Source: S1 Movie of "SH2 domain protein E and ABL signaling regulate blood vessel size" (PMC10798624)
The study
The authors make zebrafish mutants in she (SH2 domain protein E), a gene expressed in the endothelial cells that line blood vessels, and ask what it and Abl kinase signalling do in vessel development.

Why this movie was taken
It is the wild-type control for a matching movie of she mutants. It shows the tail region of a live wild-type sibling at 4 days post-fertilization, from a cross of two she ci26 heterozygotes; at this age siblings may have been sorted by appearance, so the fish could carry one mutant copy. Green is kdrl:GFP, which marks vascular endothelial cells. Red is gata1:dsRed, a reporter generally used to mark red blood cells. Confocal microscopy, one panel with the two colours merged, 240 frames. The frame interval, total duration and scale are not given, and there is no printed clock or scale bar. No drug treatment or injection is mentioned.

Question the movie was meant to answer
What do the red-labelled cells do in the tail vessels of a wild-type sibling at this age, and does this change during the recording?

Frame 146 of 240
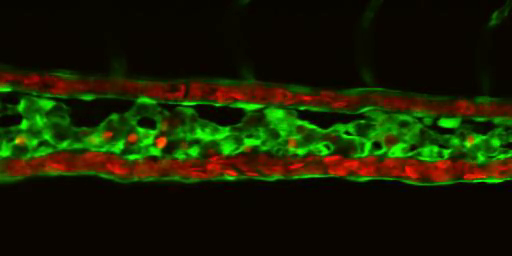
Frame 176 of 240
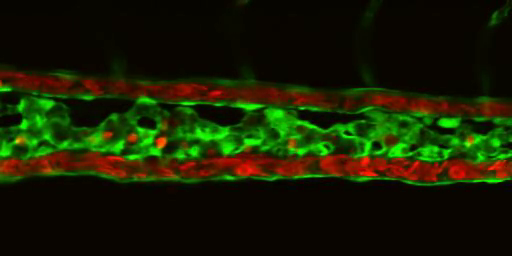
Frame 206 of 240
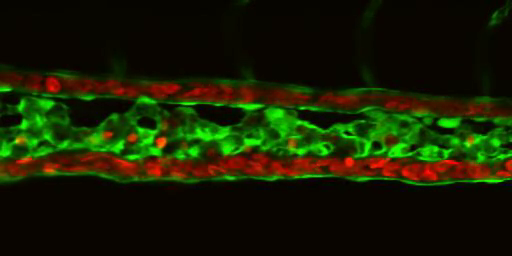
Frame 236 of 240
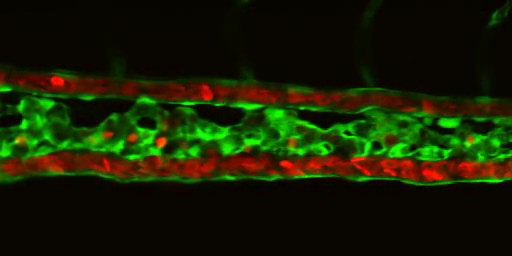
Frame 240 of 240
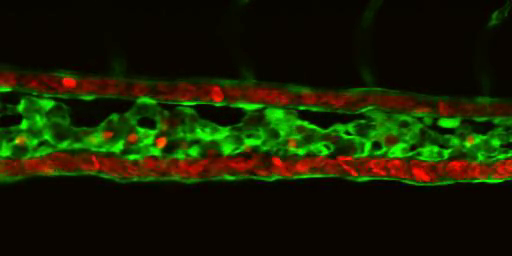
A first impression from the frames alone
One circulating red cell is caught on the venous wall, creeps in time with the pulse, catches again and is released. Seen: from about frame 167 a compact gata1:dsRed cell lags far behind the passing blood. It lies against the dorsal vein wall in frames 192-212, shifts only slightly between 199 and 212, moves faster by 219, catches again past a plexus opening at about 224-228 and rejoins the stream by 230. Established: leukocytes and blood progenitors roll and lodge in this region, whereas healthy red cells are not usually expected to tether to endothelium. Inference: weak, reversible adhesion, possibly of an immature erythroid cell testing or leaving the niche. Snagging on strut edges is the main alternative. It is a single event in one fish.

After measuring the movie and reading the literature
One blood cell creeps along a vein wall
In one normal zebrafish larva, a single red-labelled blood cell crept along the wall of the tail vein at about one seventh of the speed of the blood, while every other cell measured at the same spot swept past, and then it came loose.

What is missing comes first: this is one cell in one fish, in a single image plane, with no adhesion blockade, maturation marker or second wild-type movie. Adhesion itself is untested.

The event is real. Between frames 158 and 212 one gata1:dsRed cell lies against the dorsal wall of the caudal vein while neighbours stream just beneath it. It advances 0.55-0.72 px per frame where the blood moves about 3.5. At about frame 210 it accelerates, slows partially at 222-228, and leaves at 2.75 px per frame. The field does not drift. At the same wall rows, none of about 25 other detected passages was slow (0 of 26, 0 of 27 and 0 of 24 at three neighbouring positions that share cells), so the delay belongs to this cell rather than to stagnant fluid in that plane.

The first reader saw only the end. A slow track runs back to frame 1, about 120 px tailward, and a search for slow objects found no other clear case (score 90, against 17.8 at most in the impossible upstream direction). The early part is dim and blurred, and fast cells cross the same pixels, so the cell must then lie at another depth. That it is the same cell is inferred from continuity; template tracking failed there. Creeping in time with the pulse is not supported (r 0.24, not significant).

The best explanation, about 60%, is weak rolling or dragging on the venous wall. Snagging at one strut fits poorly with steady motion over about fifteen cell diameters. The main rival, about 25%, is a slow channel or recess at another depth from which the cell joined the main vein.

Whether the cell is immature cannot be told. Excess green travels with it, +14 grey levels in frames 189-212 against 0.4 +/- 3.3 for equally red fast cells. But it varies from +1 to +18, and bright red cells in the slow-flowing mutant movie also carry raised green (means 4.1 and 6.0, 99th percentiles 12.4 and 17.2). The signal is not proof of residual kdrl:GFP.

The source passages use the movie only to illustrate normal circulation; Figs 1, 2, S4 and S6 show no cell speeds. The kind of event is known: PMC5054008 describes a red cell attaching to the wall of the zebrafish caudal plexus and rolling, at 32 hpf. New here are only the age, the fast main vein and the comparison with neighbours. It is a clean single case, modest in interest, worth a volumetric count in many siblings.

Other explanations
1. Slow neighbouring channel or recess at another depth, the cell joining the main vein later (about 25%). For: dim and blurred until about 150, while fast cells cross the same pixels. Against: in focus and still slow in 158-212 at a wall where other cells pass fast; no second cell uses the path. Not excluded without z.

2. Mechanical snagging on a strut or GFP ledge (about 10%). For: it slows again at the plexus margin at 222-228. Against: steady creep over about 120 px instead of one fixed stop.

3. Identity other than a mature red cell, or an immature one (about 25%, compatible with rolling). For: compact shape; excess green of +14 in frames 189-212 against 0.4 +/- 3.3 (max 11.2, n=93 peaks) for equally red fast cells. Against: the excess swings from +1 to +18, averages 10.2 over 158-215 and is near null before 155. Bright red cells in the slow mutant movie also carry more green (mean 4.1 in the vein, 6.0 in the aorta, 99th percentiles 12.4 and 17.2), so slowness, focus, imaging settings or bleed-through may produce part or all of it. The cell cannot be called GFP-positive.

4. Drift, repeated frames or coding artefact: below 2%.

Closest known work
Nearest, opened in passages: PMC5054008, live images and simulation of red cells in the zebrafish caudal vein plexus at 32 hpf: one case shows 'attachment of the RBC to the vascular wall and its subsequent rolling', another bending and hanging on pillars, then flowing away. Same: single red cell, same vascular bed, wall rolling, release. Left as new: 4 dpf, main caudal vein with fast crowded flow, speed measured against about 25 other passages at the same wall. These are details, not a new phenomenon.

PMC10706262 (opened in passages): plexus pillars in fli1a:eGFP; gata1:dsRed fish; no adhering red cells in the passages read.

PMC11366026 (abstract only): HSPC/megakaryocyte-erythroid precursors stably attached to endocardium; different organ, stable.

PMC8453019 (abstract only): integrin-dependent neutrophil adhesion; different cell.

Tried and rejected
Template tracking before frame 150 jumped to fast cells. Row-position tracking in frames 1-150 too noisy. Pulse locking: not significant. Green excess as proof of a young cell: weakened by its variability and by slow mutant red cells. Dorsal aorta kymographs, viewed by eye, showed no similar track. Mutant movie as control for recurrence: unusable, bulk flow slow.

